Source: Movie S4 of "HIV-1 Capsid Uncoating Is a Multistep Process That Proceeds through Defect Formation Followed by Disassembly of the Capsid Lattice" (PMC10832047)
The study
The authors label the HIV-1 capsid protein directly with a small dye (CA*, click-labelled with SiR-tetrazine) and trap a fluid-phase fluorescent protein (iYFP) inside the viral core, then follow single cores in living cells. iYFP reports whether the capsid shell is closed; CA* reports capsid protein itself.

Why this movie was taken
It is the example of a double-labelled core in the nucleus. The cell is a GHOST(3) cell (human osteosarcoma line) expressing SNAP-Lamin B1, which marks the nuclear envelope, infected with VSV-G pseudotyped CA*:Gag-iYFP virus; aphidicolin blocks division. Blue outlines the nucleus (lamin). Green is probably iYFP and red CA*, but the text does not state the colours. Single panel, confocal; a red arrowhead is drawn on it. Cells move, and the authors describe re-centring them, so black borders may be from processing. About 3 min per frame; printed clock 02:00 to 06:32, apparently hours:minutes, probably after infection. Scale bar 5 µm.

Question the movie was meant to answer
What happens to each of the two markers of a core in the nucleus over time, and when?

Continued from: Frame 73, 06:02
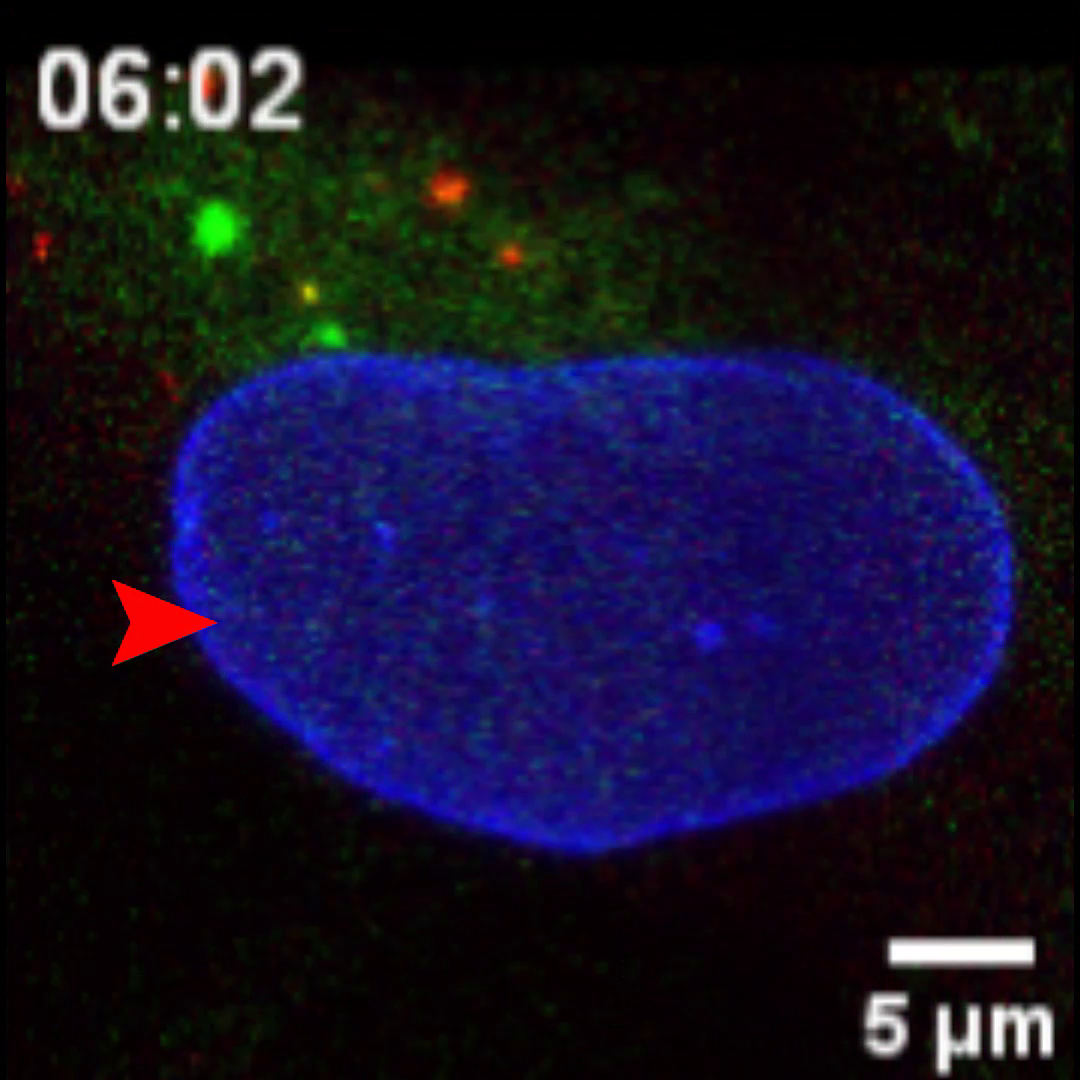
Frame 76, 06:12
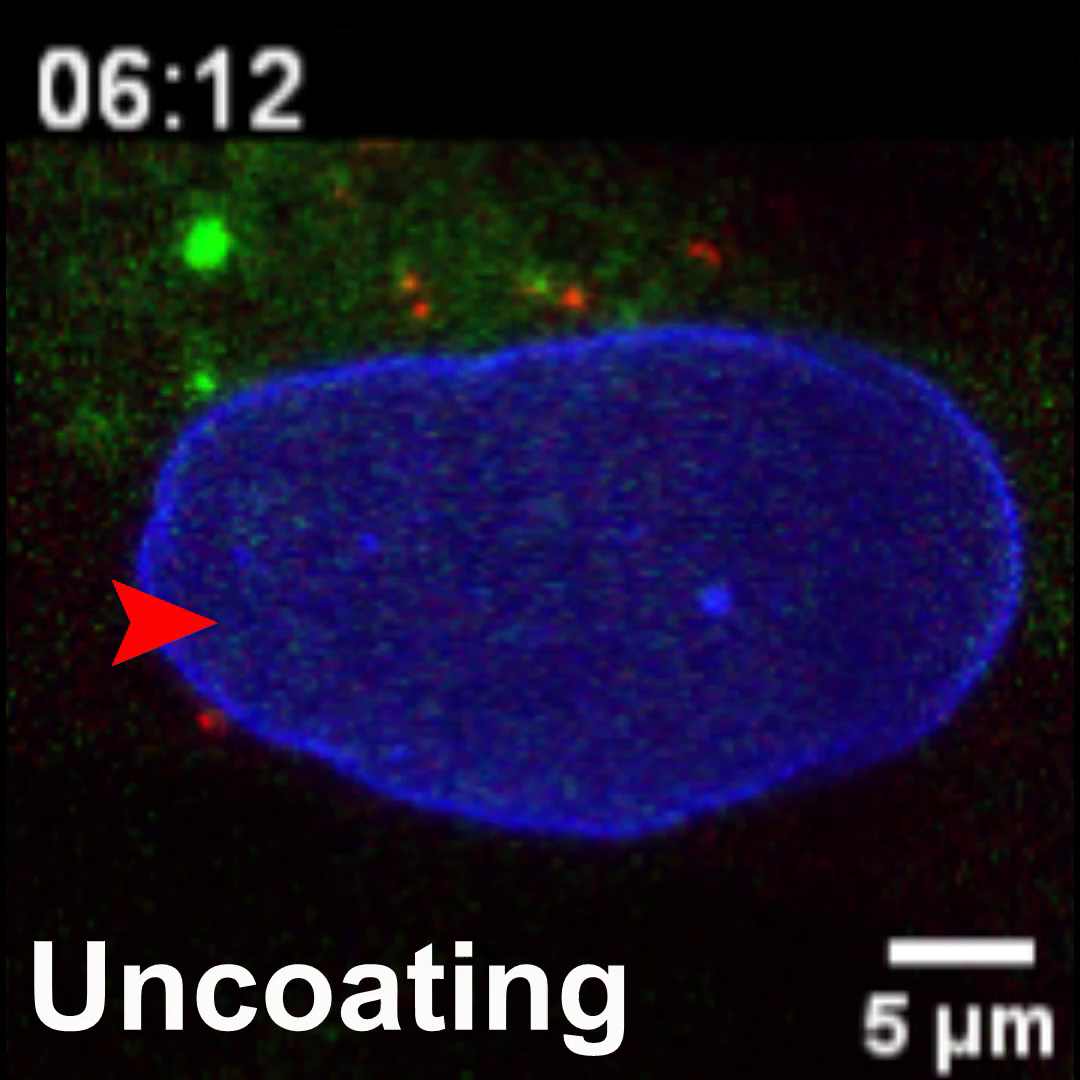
The opened core has now probably lost its detectable capsid protein: the authors caption 06:12 "Uncoating", about 44 minutes after the integrity-loss caption. CA* is back at 06:05 as a small but clear spot in the core's usual place below the paired lamin B1 foci, about as bright as it was at 05:51 to 05:55. The near-absence at 06:02 was therefore probably focus or noise, and the lattice was still largely there 37 minutes after the breach.

No spot stands out at 06:08 or 06:12. At 06:08 the envelope folds across or beside the site and could hide or displace a dim remnant, but by 06:12 it has smoothed and the foci and outside CA*-bearing bodies remain visible. If this absence holds, the capsid lattice went from mostly present to undetectable within about seven minutes, an abrupt collapse rather than a slow erosion. Subunits probably dissociated and diffused away until too few stayed together to detect, so a few could persist unseen. Two time points alone cannot settle this.

An iYFP-bearing punctum beside the fold is not the core regaining iYFP: similar puncta lie outside the envelope before and after, perhaps one particle passing along it.

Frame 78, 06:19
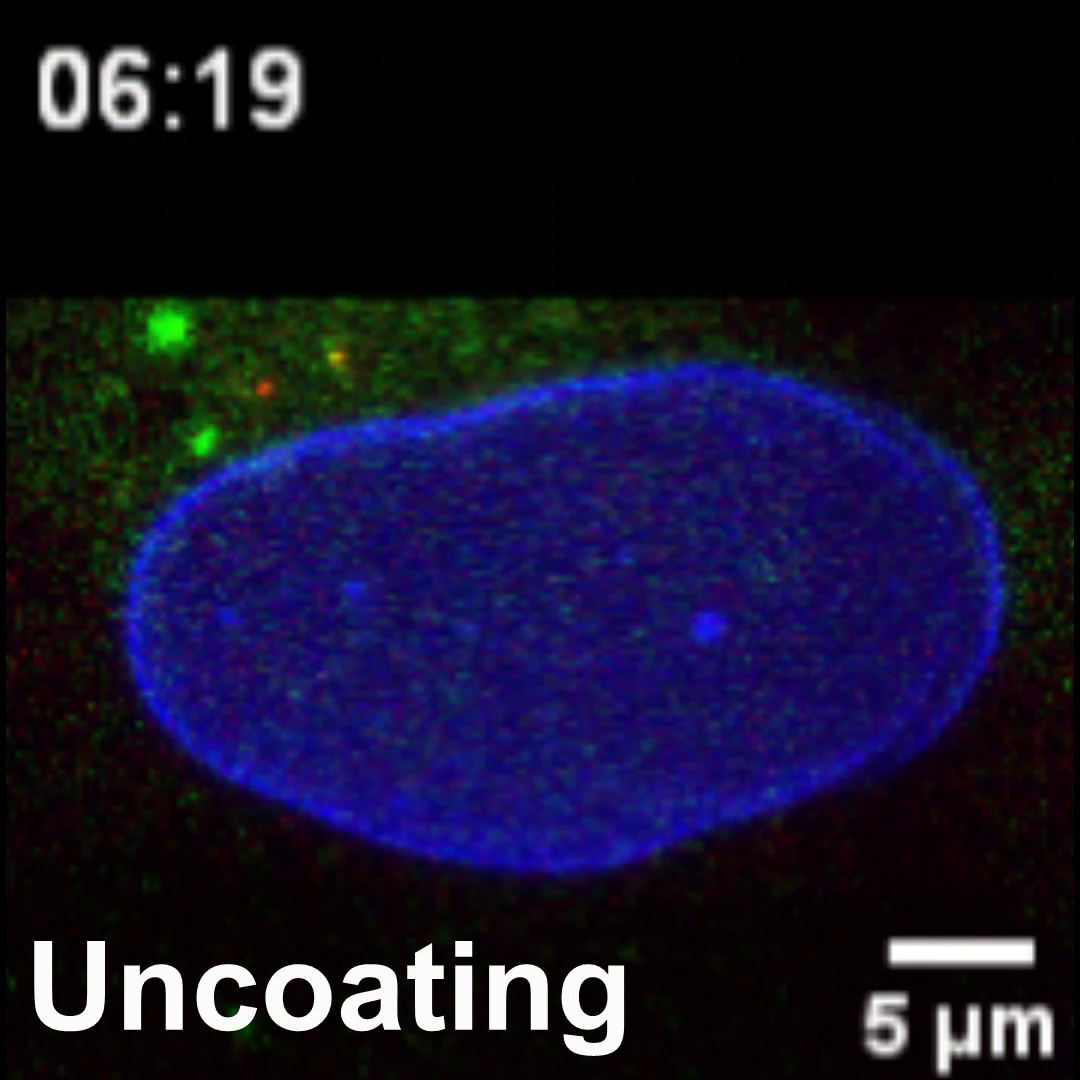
The capsid lattice is most likely gone for good: no CA* spot returns to the core's place below the paired lamin B1 foci at 06:15 or 06:19, making four time points in a row without one. The earlier absence at 06:02 reversed within about three minutes, whereas this one has lasted 11. The nucleus turns only about 3°, the foci stay sharp and CA*-bearing bodies outside remain detectable, so defocus or bleaching of the whole field is unlikely. Any subunits still bound to the viral genome are probably too few to detect.

In other work, this late uncoating frees the viral DNA near its integration sites, but no DNA marker shows its fate here.

A probable iYFP-bearing punctum sits on the lamin B1 rim at 06:15 and is gone by 06:19. It could be a particle briefly at a pore, or one passing over the nuclear edge; nothing shows entry. The far end again has a second lamin contour, so that bulging continues independently of uncoating.

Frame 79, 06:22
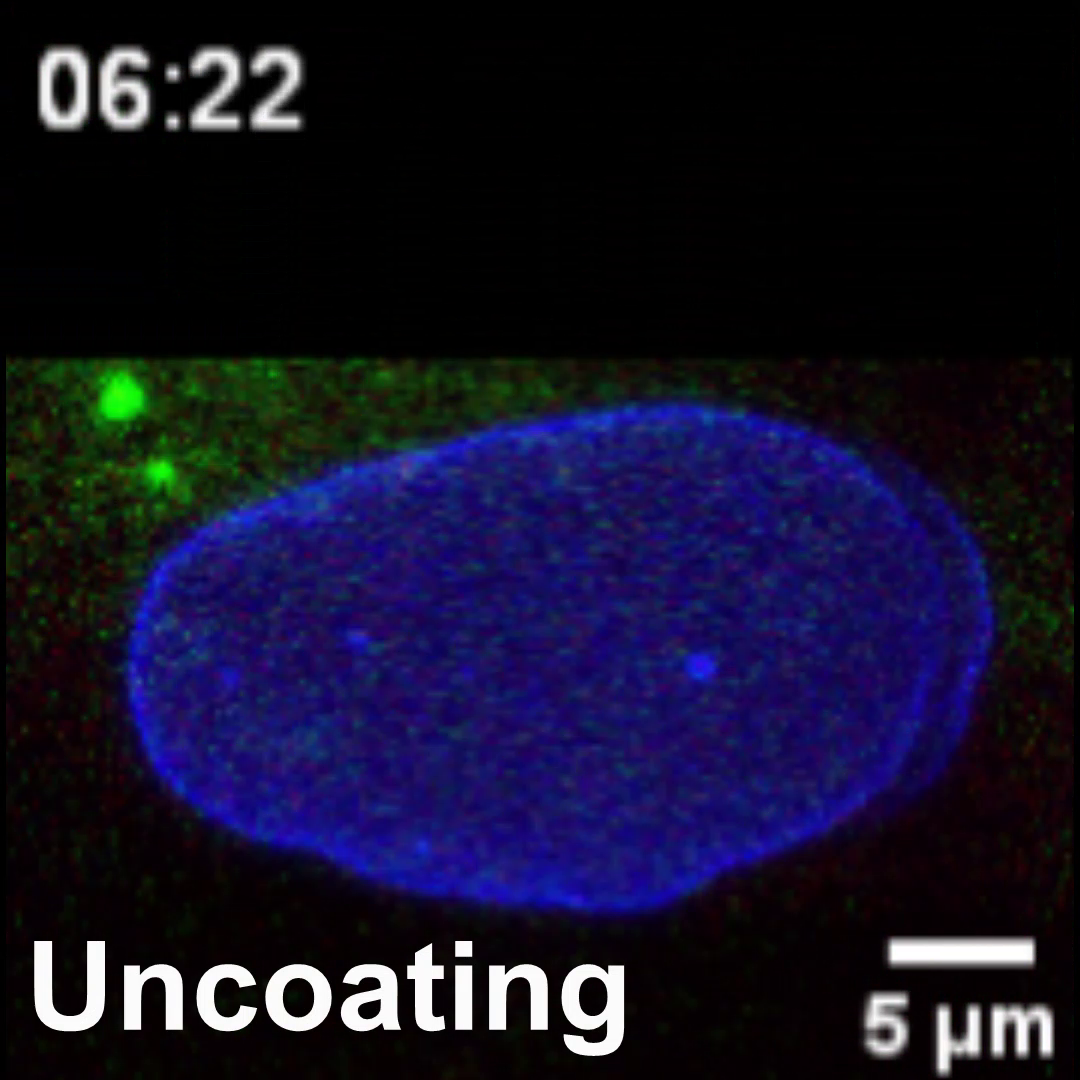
The opened core remains without a detectable capsid lattice: no compact CA* spot returns to its place below the paired lamin B1 foci, now five time points in a row and about 14 minutes. A faint, broad haze of probable CA* lies near the site at 06:22, but similar patches appear against the rim, so it is more likely background, perhaps from cytoplasm above or below, than subunits spreading from the core. Freed subunits should in any case dilute through the nucleus too quickly to follow. The foci remain visible and the large CA*-bearing bodies outside stay bright, so focus and labelling still seem adequate.

The nucleus turns only 2 to 3°. Its far-end lamin B1 contours separate further, and a shallow dent forms on the side away from the bright bodies, so envelope bending goes on after uncoating. The two small probable iYFP-bearing puncta outside are gone, probably moved out of the optical section.

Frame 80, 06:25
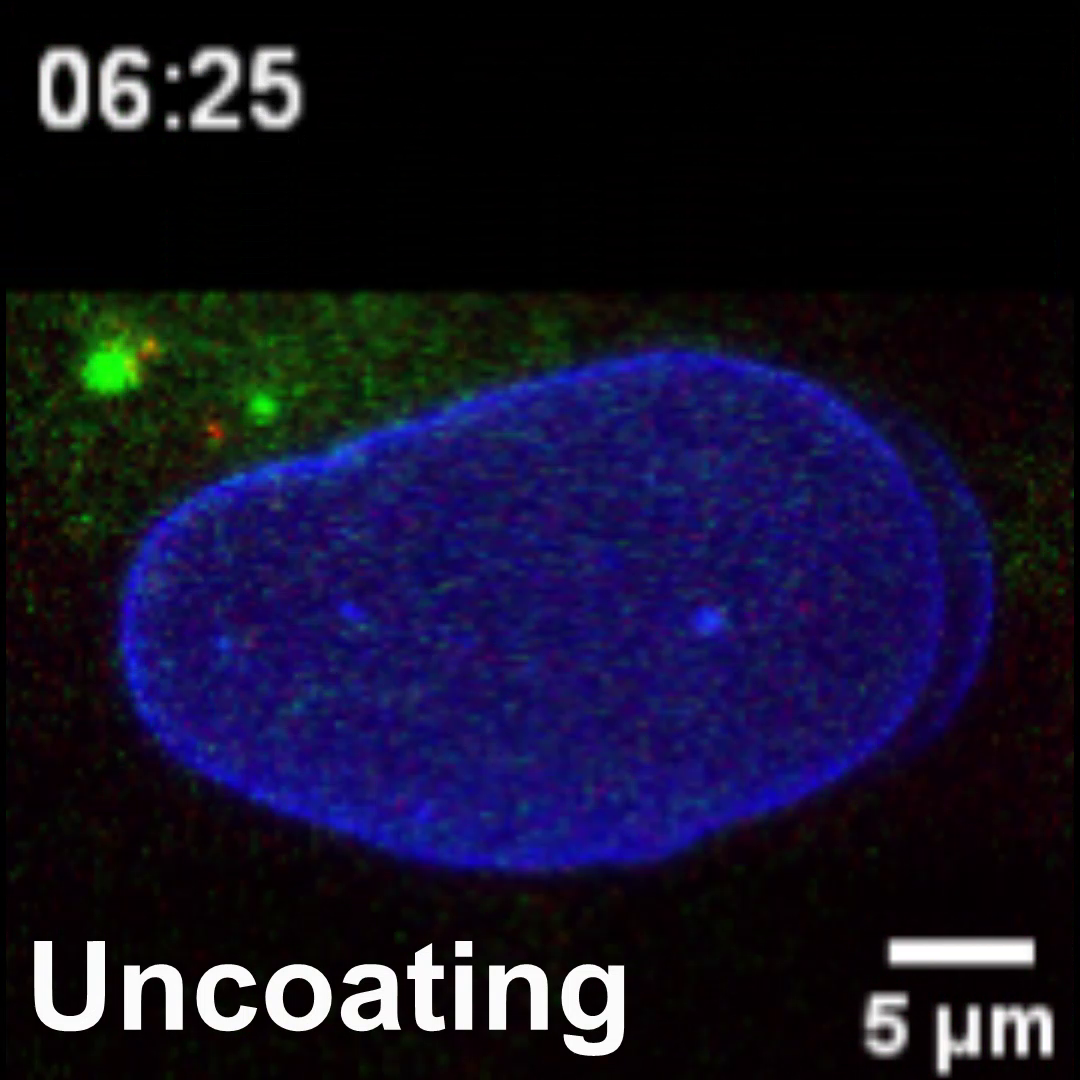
The opened core still shows no capsid lattice: a sixth consecutive time point, about 17 minutes after its CA* spot disappeared, leaves only weak specks at its place below the paired lamin B1 foci, no stronger than those elsewhere in the nucleus. The broad haze seen there at 06:22 has not held together, supporting background rather than a lasting capsid remnant. The foci remain sharp, and two small puncta carrying probable iYFP reappear outside near the bright CA* bodies, so both that marker and CA* are still detectable.

The smaller CA* body lies about 4 µm farther along the envelope relative to the larger one. If it is the same body, an endosome moving on microtubules could cover that distance in three minutes, but one step cannot identify the transport.

The nucleus turns about 3° and dents on the side facing these bodies, while the previous dent opposite smooths. Its far-end lamin B1 contours stay separate.

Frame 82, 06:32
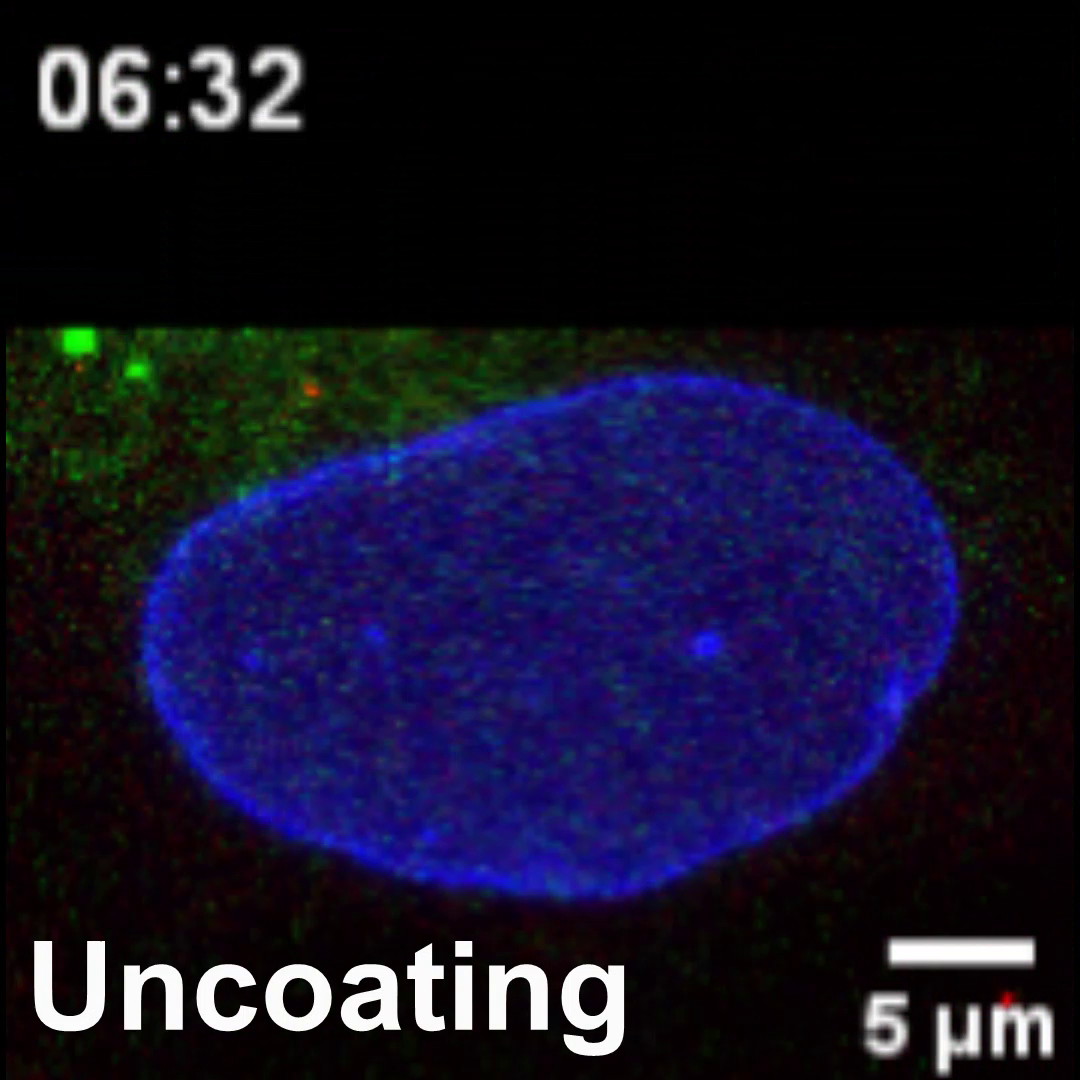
The opened core ends the movie with no detectable capsid lattice: no compact CA* spot returns to its place below the paired lamin B1 foci at 06:29 or 06:32, making eight time points and about 24 minutes without one. The foci stay visible and CA*-bearing bodies outside remain bright, so lasting loss of most subunits is the best explanation.

This core therefore shows two separate and abrupt steps. It lost iYFP between 05:24 and 05:28, when its shell opened, but kept CA* at about its earlier strength until 06:05, losing it by 06:08 to 06:12. The opened lattice thus outlasted the breach by roughly 40 minutes, close to the 44 minutes between the authors' captions. That is longer than the 8 minutes or so for half of a GFP-tagged capsid signal to go in other work (PMC13223229), though one core cannot give a typical delay and the labels and cells differ.

An iYFP-bearing punctum touches the lamin B1 rim at 06:29; by 06:32 only one a few micrometres away, outside, is seen, so entry is not shown. The far-end second contour fades and a notch forms nearby, so the envelope keeps reshaping after uncoating.

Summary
An HIV-1 core is a closed capsid shell around the viral genome. This one appeared to be already inside the lamin B1-lined nucleus at 02:00. It carried both iYFP and CA*, with brief dips that recovered, until 05:24, so the shell probably stayed closed for almost three and a half hours. Meanwhile the nucleus rotated, folded and stretched. The core mostly moved with the internal lamin B1 foci and sprang back after a cleft pressed against it around 03:59, which suggests a tether to nuclear material.

By 05:28 iYFP had vanished for good while CA* was unchanged, and the authors caption this "Integrity loss". The opened core stayed in place and kept CA* at about its earlier strength for more than half an hour. CA* was last seen at 06:05 and was absent from 06:08 to 06:32. "Uncoating" is captioned at 06:12. Most capsid subunits had probably left by then, but no marker shows the viral DNA.

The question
Largely answered for this core. The two markers are lost at clearly different times, each abruptly. Both are present at 02:00, 02:54, 04:50 and 05:24. iYFP is gone at 05:28 and never returns, while CA* persists to 06:05 and is absent in eight time points from 06:08. The open capsid thus outlasted the breach by about 40 minutes, against 44 minutes between the captions. In other work with GFP-tagged capsid, half the capsid signal was lost about 8 minutes after the content marker (PMC13223229).

Which marker is which is the reverse of the background's guess. It rests on the authors' companion movies: cores labelled with CA* alone, a captioned "iYFP loss", and cores opened with PF74 all agree.

CA* flickers (close to background at 06:02, back at 06:05) and a fold crosses the site at 06:08, so the final loss is less precisely timed than the first. This is one core.

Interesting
1. The core kept its place among the lamin B1 foci both before and after opening. Its anchor may therefore not need a sealed shell, and could be CPSF6, chromatin or the envelope. In other work, nuclear cores sit in speckles, and displacing CPSF6 makes them leave (PMC13223229). Confinement is fairly sure, the partner here unknown. Test: three-dimensional tracking with labelled chromatin and speckles, with and without CPSF6 binding.

2. CA* stayed steady for about 37 minutes after the breach, then disappeared within about seven minutes. An opened lattice may hold together until a second event breaks it up, such as release of the viral DNA or loss of a stabilising partner. The fold near the core at 05:14 and the one across the site at 06:08 make mechanical triggers possible, yet the core survived closer contact at 03:59; growing viral DNA is an alternative for the first step. Confidence is low from one core. Test: relate both losses to folds in many cores, label viral DNA, and block reverse transcription or relax actomyosin.

3. Large bodies near the nucleus carry mainly CA*. They could be endosomes or lysosomes where iYFP is quenched by acid or degraded while capsid or its dye remains. Similar bodies gather beside the nucleus in the companion movie of CA*-only virus. Their presence is certain, their identity a guess. Test: label lysosomes, and neutralise them once infection has entered to see whether iYFP returns.

